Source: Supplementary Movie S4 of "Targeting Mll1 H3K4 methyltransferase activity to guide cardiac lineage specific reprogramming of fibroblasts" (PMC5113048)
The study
The authors turn mouse embryonic fibroblasts directly into induced cardiomyocyte-like cells with a virus carrying three cardiac transcription factors, Mef2c, Gata4 and Tbx5 (MGT). They test whether changing epigenetic regulators alters this conversion, including with MM408, a small molecule that blocks the interaction of the H3K4 methyltransferase Mll1 with WDR5.

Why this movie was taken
It is one of a pair (S3 and S4) used to assess the function of the cells about 4 weeks after reprogramming. The cells are loaded with a Rhod-3 calcium dye (shown red-orange, brighter when intracellular calcium rises). One movie of the pair should show MM408-treated cells and the other the control without MM408. By analogy with the order of S5 and S6, S4 is probably the control, but the available caption does not say so. Single panel, one field; no clock or scale bar is visible in the supplied frames, and frame interval and scale are not given.

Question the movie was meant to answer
Does the calcium signal in these cells change over time without external stimulation, and if so in which cells and in what pattern?

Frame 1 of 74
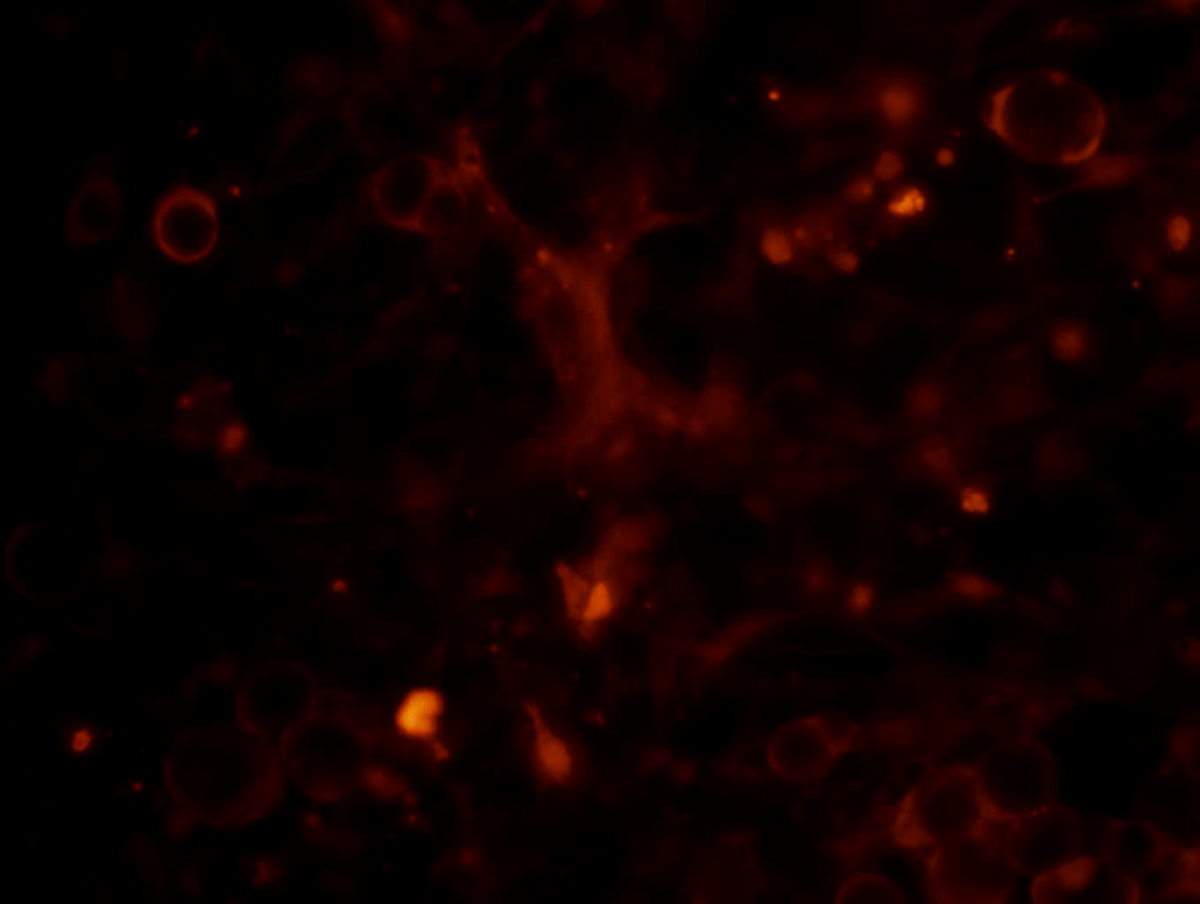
This is a mixed culture about four weeks after fibroblasts received Mef2c, Gata4 and Tbx5, so fully or partly converted cells probably sit among fibroblasts that never converted. In a working cardiomyocyte, depolarization opens L-type calcium channels, the entering calcium triggers ryanodine receptors to release more from the sarcoplasmic reticulum, and SERCA and the sodium-calcium exchanger then clear it. Rhod-3 would report each cycle as a fast cell-wide rise and slower fall. Spontaneous, repeated transients would show that a cell has assembled this machinery and can trigger it unaided, although some non-cardiac cells also oscillate, usually more slowly.

At this moment calcium signal is uneven across the culture. A large, spread, branched cell or group of joined cells holds a modest, diffuse signal, while a tapered cell and an angular cell beyond it are brighter, and much of the surrounding layer is dim. The compact, very bright bodies may be rounded, stressed or dying cells with high calcium or trapped dye. The round profiles have dye only in a thin rim, suggesting an interior that excludes it, perhaps a vacuole or lipid store. Because Rhod-3 is not ratiometric, brightness here also reflects loading and thickness, so one frame cannot separate a cell caught mid-transient from one that is steadily bright.

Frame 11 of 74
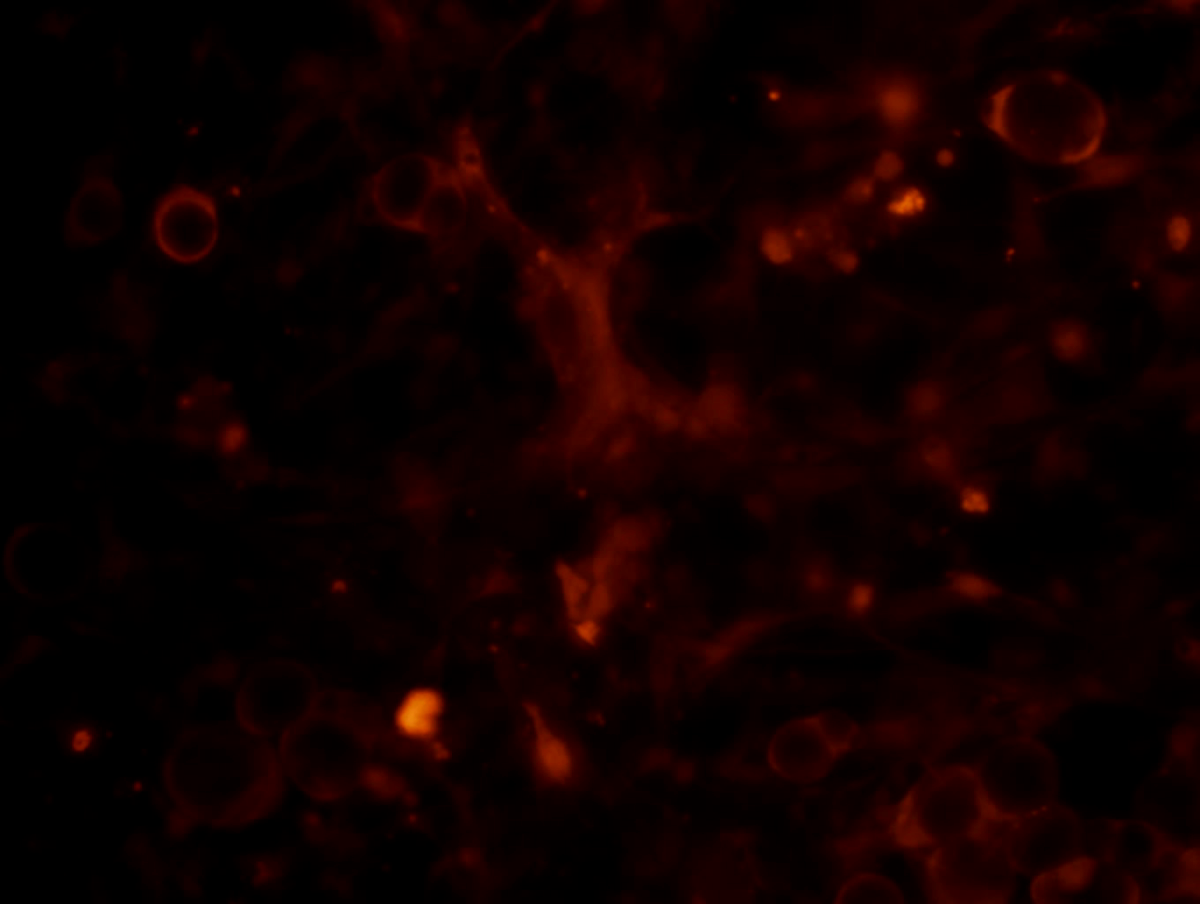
Spontaneous calcium activity is now evident at several sites, each firing locally. In the angular group below the branched cell, the lobe that was bright at the start loses signal, partly recovers at frame 4 and is low by frame 8. The lower tip, dim at frame 10, then rises more than twofold in one step at frame 11. A segment at the foot of the branched cell fires at frame 4 and the rounded end beyond it at frame 7, while a small patch inside the trunk flickers by 15 to 20% at frames 4 and 8. A dim cell between the tapered cell and the cluster of rimmed profiles lights at one edge at frame 5 and across its body at 6, and a weak transient moves along a thin process beside that cluster from frame 8 to 10.

The very bright compact body and the tapered cell hold nearly steady through these jumps, so a lamp or focus change is unlikely. Calcium is probably being released and cleared in separate small cells, or locally from ryanodine or IP3 receptors within larger ones. The spread from an edge or along a process fits regenerative release. None of this is the uniform transient of a well-coupled cardiac sheet, and the pattern does not by itself show cardiac identity.

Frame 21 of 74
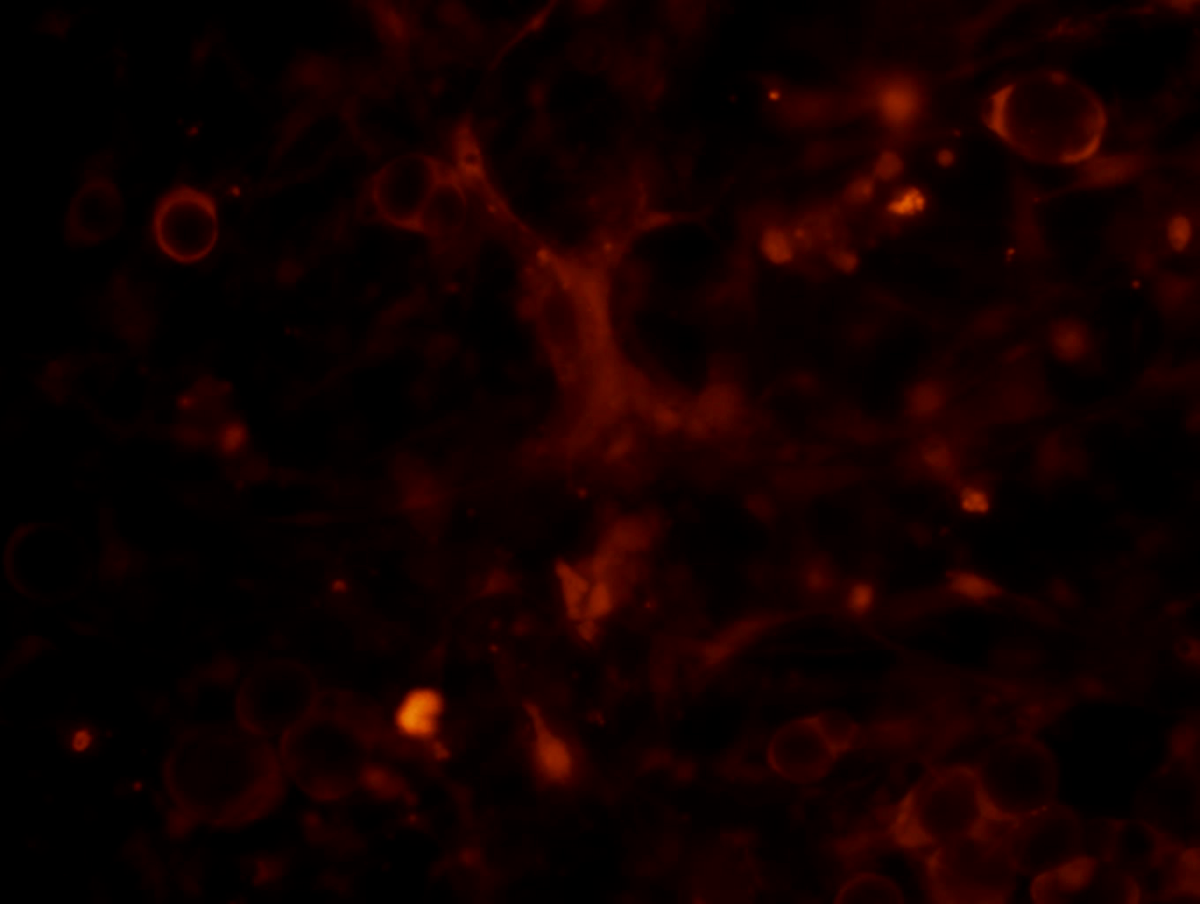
The angular cell group completes two separate calcium transients in this interval, one after the other. The lower tip, lit at frame 11, stays high to about 13 and has largely cleared by frame 16. The neighbouring lobe, beyond a dark seam, then starts to rise at frame 17, about doubles by 18, is falling at 19 and has lost most of the rise by 21, while the tip stays low.

A quick rise with a slower decline fits channel-driven calcium release followed by pumping back into stores and out of the cell. Because the seam sharply bounds the lobe's rise, I now favour separate touching cells over compartments of one cell, though this is not proven. Their different timing suggests they are weakly coupled, or not coupled, through gap junctions. The lobe is the one that was bright at the start, so it fires repeatedly, but without a frame interval its rate cannot be called cardiac.

Other sites stay active too. The patch inside the branched cell's trunk flickers again at frames 14 and 20 by more than 20%, and its middle and flank follow at 21, so local release recurs within this cell or in small cells lying on it. The dim cell near the rimmed profiles fires again at 13 to 14, once more from its edge into its body. The tapered cell and rimmed profiles show no transient.

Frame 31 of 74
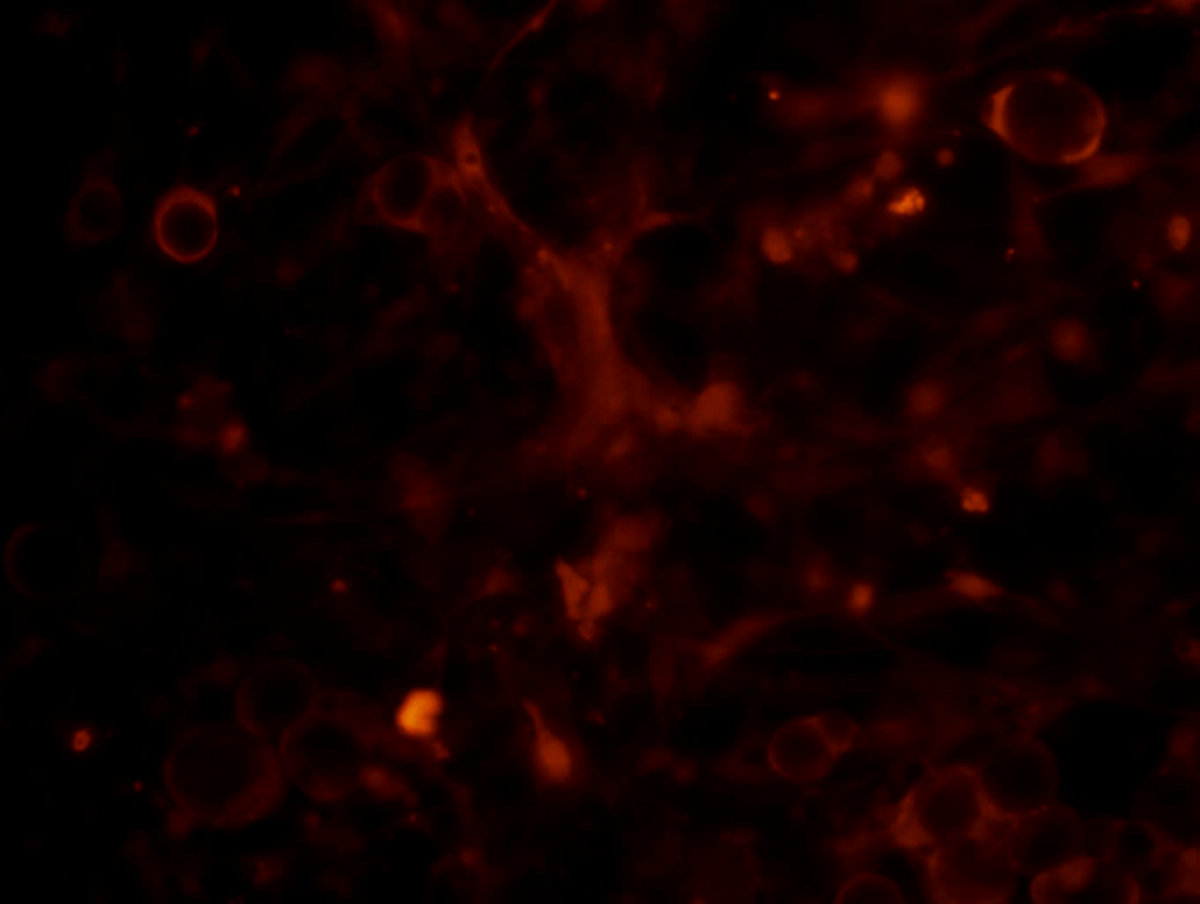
The angular group's lobe, the branched cell and a thin process all fire in this interval, mostly at different moments. The short segment at the foot of the branched cell rises by about half in one step at frame 23, its strongest transient so far, and decays to baseline by about frame 28. The lobe beside the seam flares at frame 26 and is back near baseline by 29. A slender process lights at frame 26 next to the very bright compact body and at 27 along its far part, then fades by about 29, so calcium release seems to travel along it. From frame 29 the rounded end beyond the foot segment brightens, and it is still rising at 31.

The trunk's core patch flickers again at frame 25 but does not follow the foot's large rises, so the segment and rounded end are probably separate small cells against it, though local release within one cell remains possible. The shared onset at frame 26 of lobe and process could be coincidence. Repeated firing suggests stores that refill and release again, but the scattered timing argues against a coupled, synchronously beating sheet and does not establish cardiac identity.

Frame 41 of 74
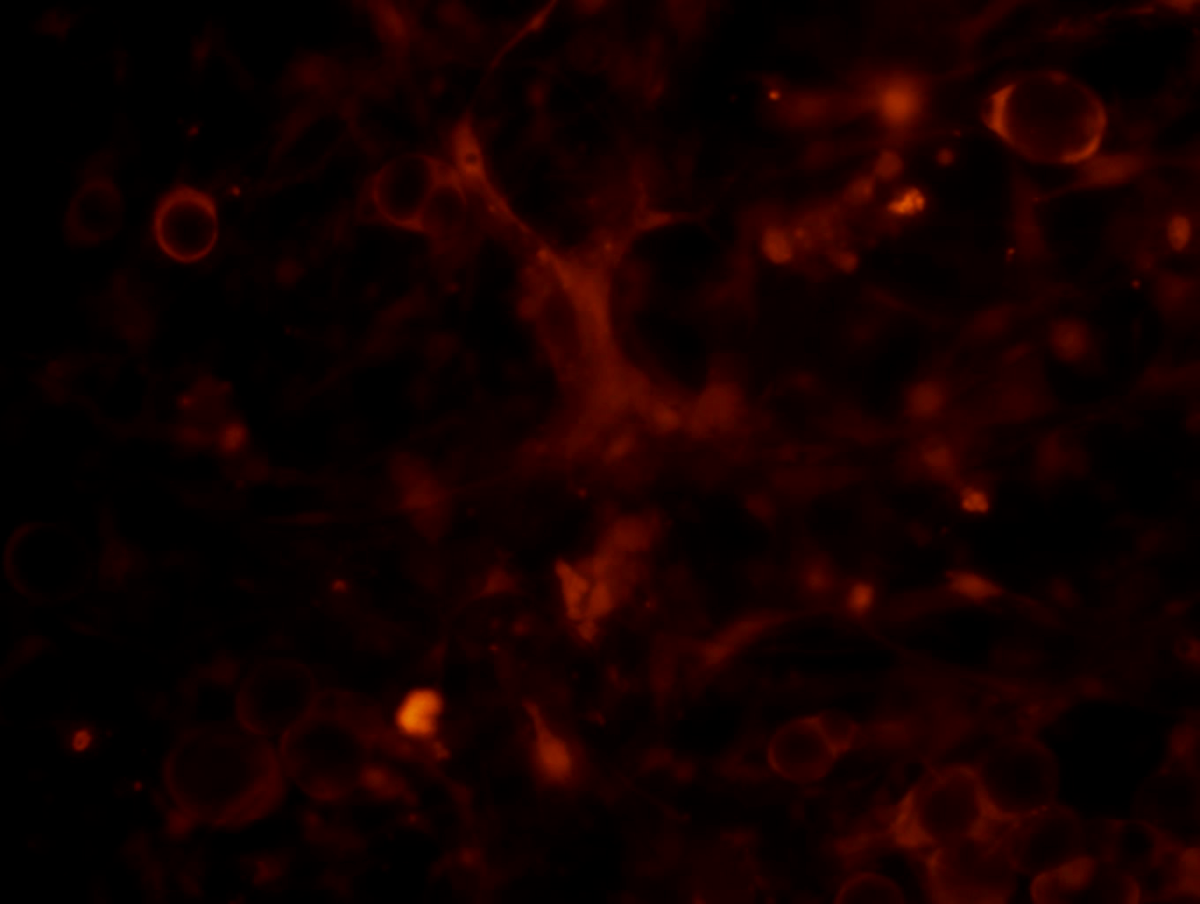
The rounded cell or lobe at the foot of the branched cell peaks at frame 32 and then clears its calcium. It is still bright at 33, weaker by 34 and near baseline by about 36 to 37, where it stays to frame 41. This gradual fall fits calcium being pumped back into stores and out of the cell. The adjoining segment shows no matching rise, so the site still behaves as a separate unit.

A thin process running past the lower tip of the angular group fires as a travelling transient. Its middle lights at frame 35; by 36 the signal has reached both ends, one of them a small spot that more than doubles and then fades in place over about four frames. The spread from a focus and the decay without movement fit calcium release carried along a process, not drifting debris.

The trunk's core patch fires again at frames 36 and 41, by about 20% each time and for only a frame or two, without spreading through the branched cell. The angular group's lobe shows no new flare. Its earlier repeated firing therefore includes a quiet stretch, which suggests irregular spontaneous release rather than steady pacemaking, though events between frames could be missed.

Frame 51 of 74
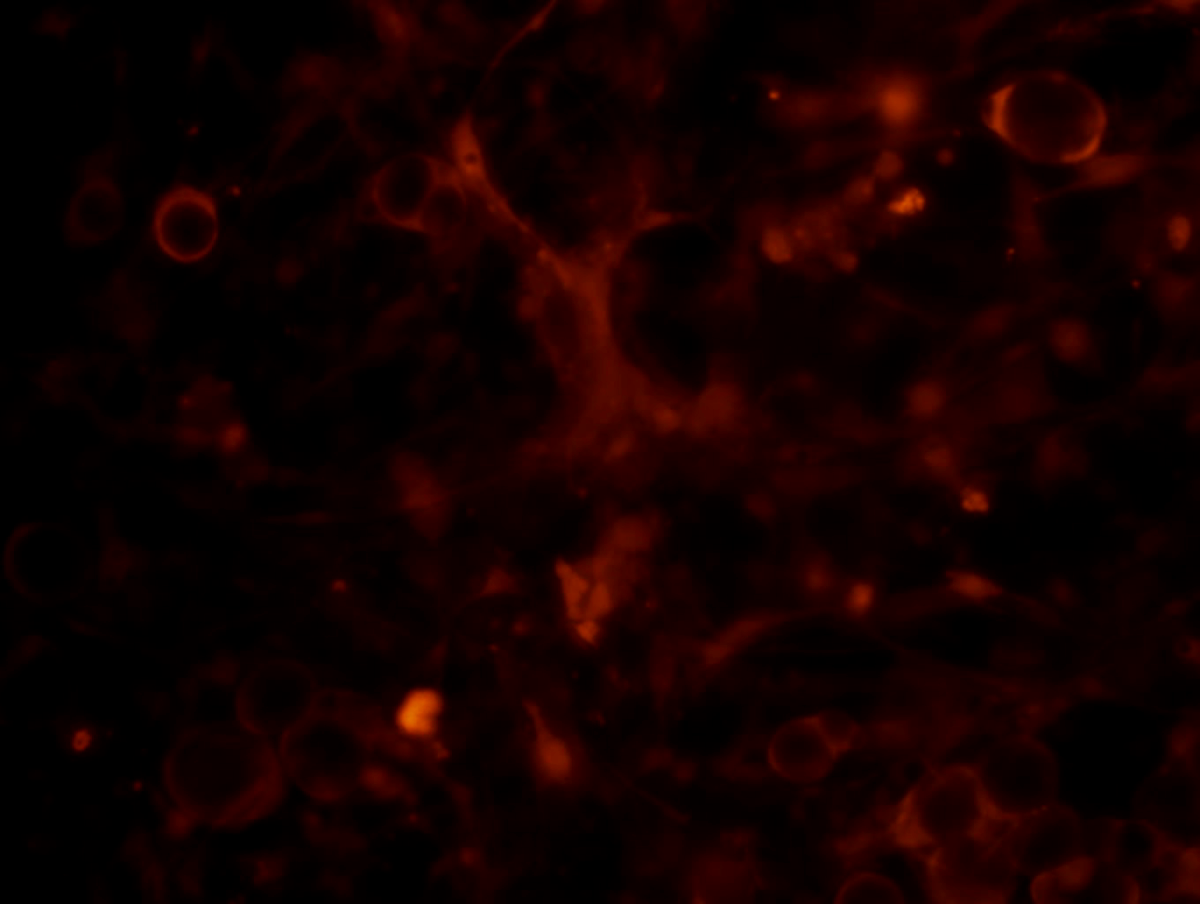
The angular group ends its quiet stretch, and two of its parts fire in sequence. The lobe beside the dark seam is rising by frame 43, peaks at 44 to 45, fades from 46 and is near baseline by 48. The lower tip then starts to brighten at 50 and is high by 51. Calcium stays low on the far side of the seam during the lobe's flare, which again favours separate, poorly coupled cells.

The same lobe fired near frames 18 and 26 and has now fired after a longer gap. Its stores evidently refill, but its rhythm is irregular, more like spontaneous store release than regular pacemaking. The tip may be following the lobe through a slow signal such as diffusing IP3 or released ATP. However, the lobe's earlier flares were not reliably followed by the tip, so chance timing is as likely.

The branched cell keeps flickering in patches: its trunk core at 44, by about a quarter, the strongest so far; its flank at 45; and its foot segment weakly at 46. The dim cell near the rimmed profiles fires a third time, again at its edge at 50 and over its body at 51, so release there probably starts at a fixed site. The tapered cell and rimmed profiles show no transient, and there is still no coordinated, beating-like activity.

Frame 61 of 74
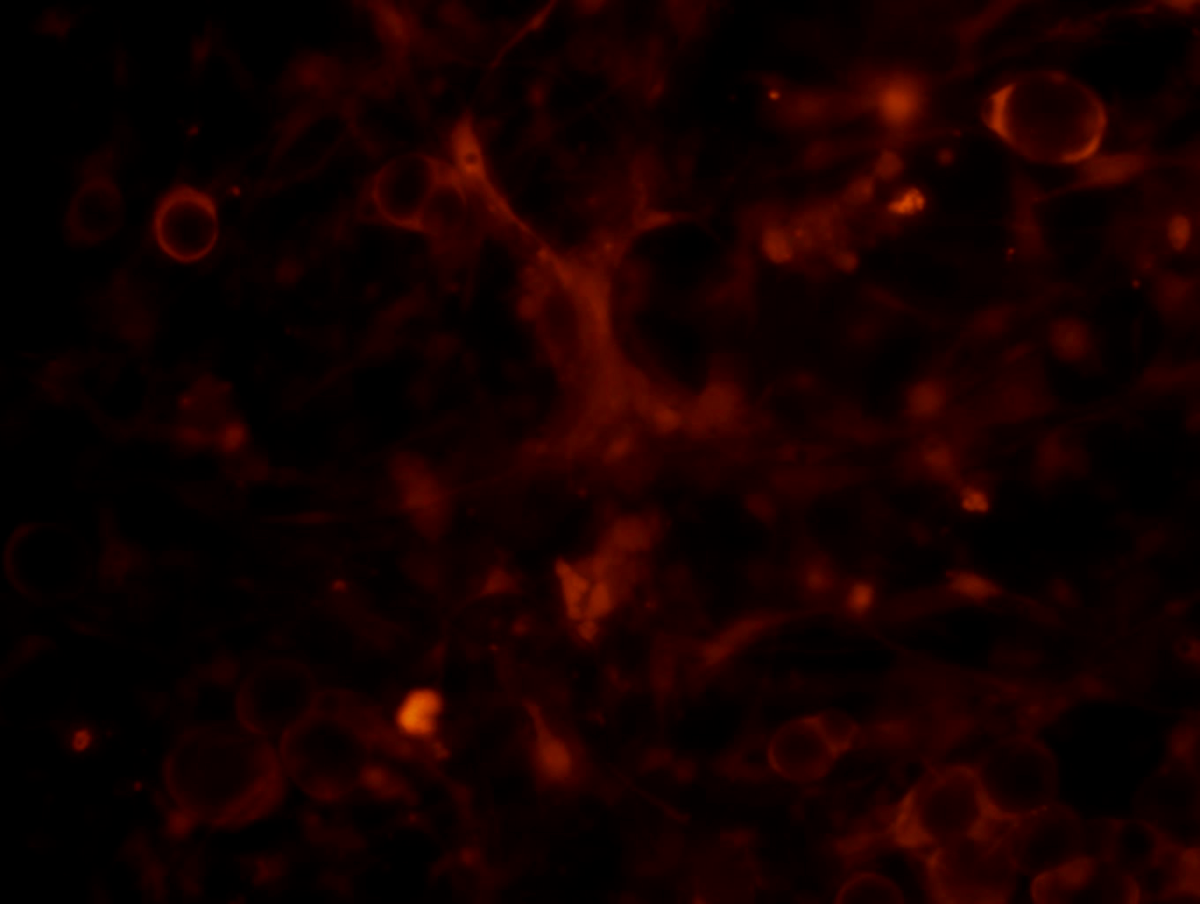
The angular group finishes one calcium transient and fires another that overlaps it. The lower tip stays on a plateau until about frame 55 and clears only by 58 to 59, a longer transient than its first. While the tip is still high, the lobe beside the dark seam rises abruptly at frame 54, peaks at 55 and is back near baseline by 58, with the part across the seam barely changing. The lobe's flares are also shrinking: it about doubled near frame 18 but gains only about a third now. Incomplete refilling of its stores could explain this, as could weaker triggering.

The lobe's flares near frames 18, 26, 44 and 55 are unevenly spaced. The tip came before the lobe here and around frames 11 to 18, but the flares at 26 and 44 had no tip rise before them. An occasional weak influence between the two is possible, but independent firing is as likely.

The branched cell fires in several patches at frame 54, in trunk core, flank and foot together, and again in the core at 58 and the foot at 59. Where the trunk meets its upper arms, calcium signal rose slowly over more than ten frames, peaked at 54 and has now fallen back, a much slower kind of event. The tapered cell and rimmed profiles show no transient, and nothing yet resembles coordinated cardiac activity.

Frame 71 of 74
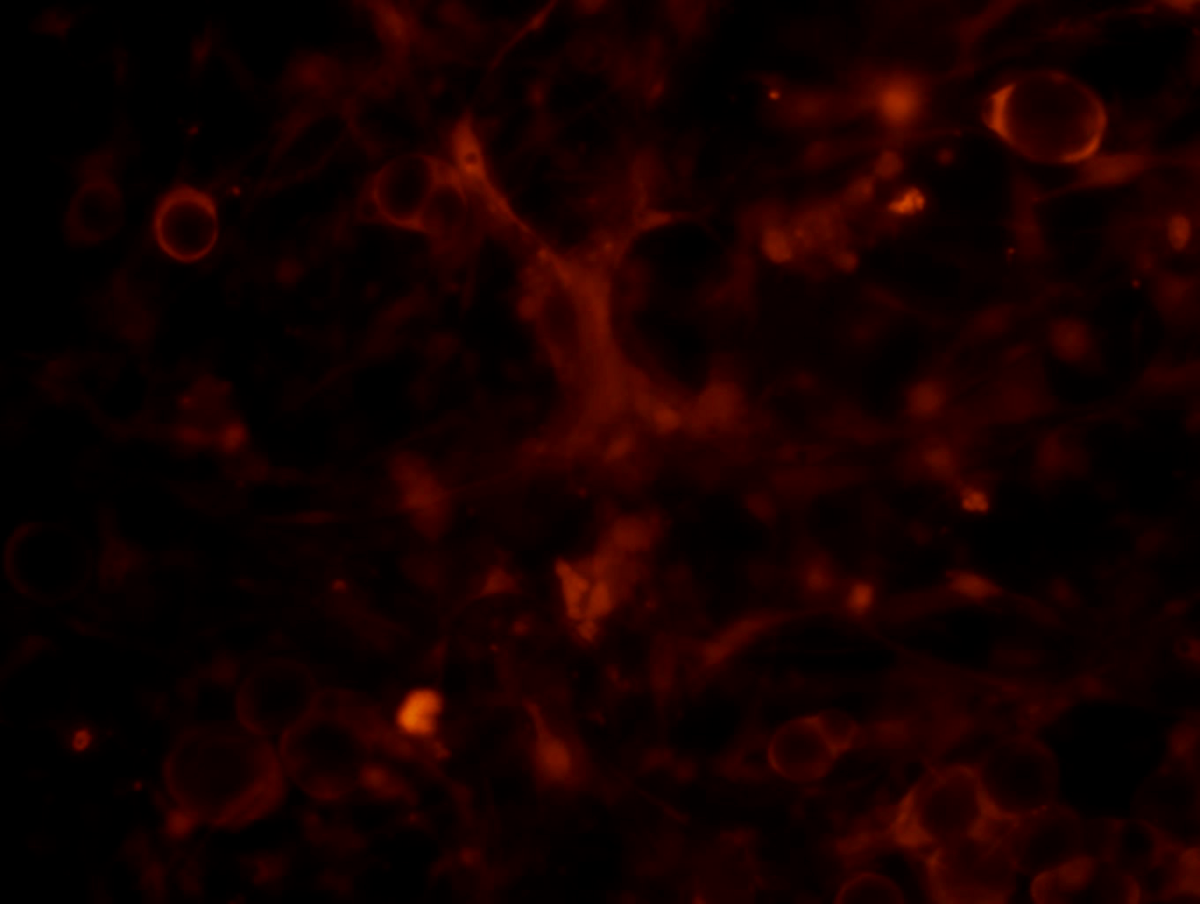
Calcium activity has contracted to small patches in the branched cell, while the rest of the culture is quiet. The trunk's core fires at frame 63 and more strongly, by about 20%, at 68; its foot fires at 67, the strongest rise yet seen there; and its flank fires at 62 and 71. Each event lasts only a frame or two, and the patches fire in no fixed order, so they behave as local release sites or as small separate cells on the trunk rather than as one cell responding to an action potential.

The angular group stays near baseline on both sides of its seam. Its lobe, which last peaked near frame 55, has now been silent for almost as long as its earlier gap between frames 26 and 44. The segment and rounded end beyond the branched cell's foot show no clear transient either.

Most cells are brighter than at the start, so general bleaching or dye loss does not explain the silence. The core patch has been firing at intervals of mostly about four to six frames, the closest thing here to repeated pacing, but it is small and variable. Because its transients are as brief as the sampling, its true rate could be faster. Activity so far is spontaneous, sparse, local and uncoordinated, and this does not establish that the active cells are cardiac.

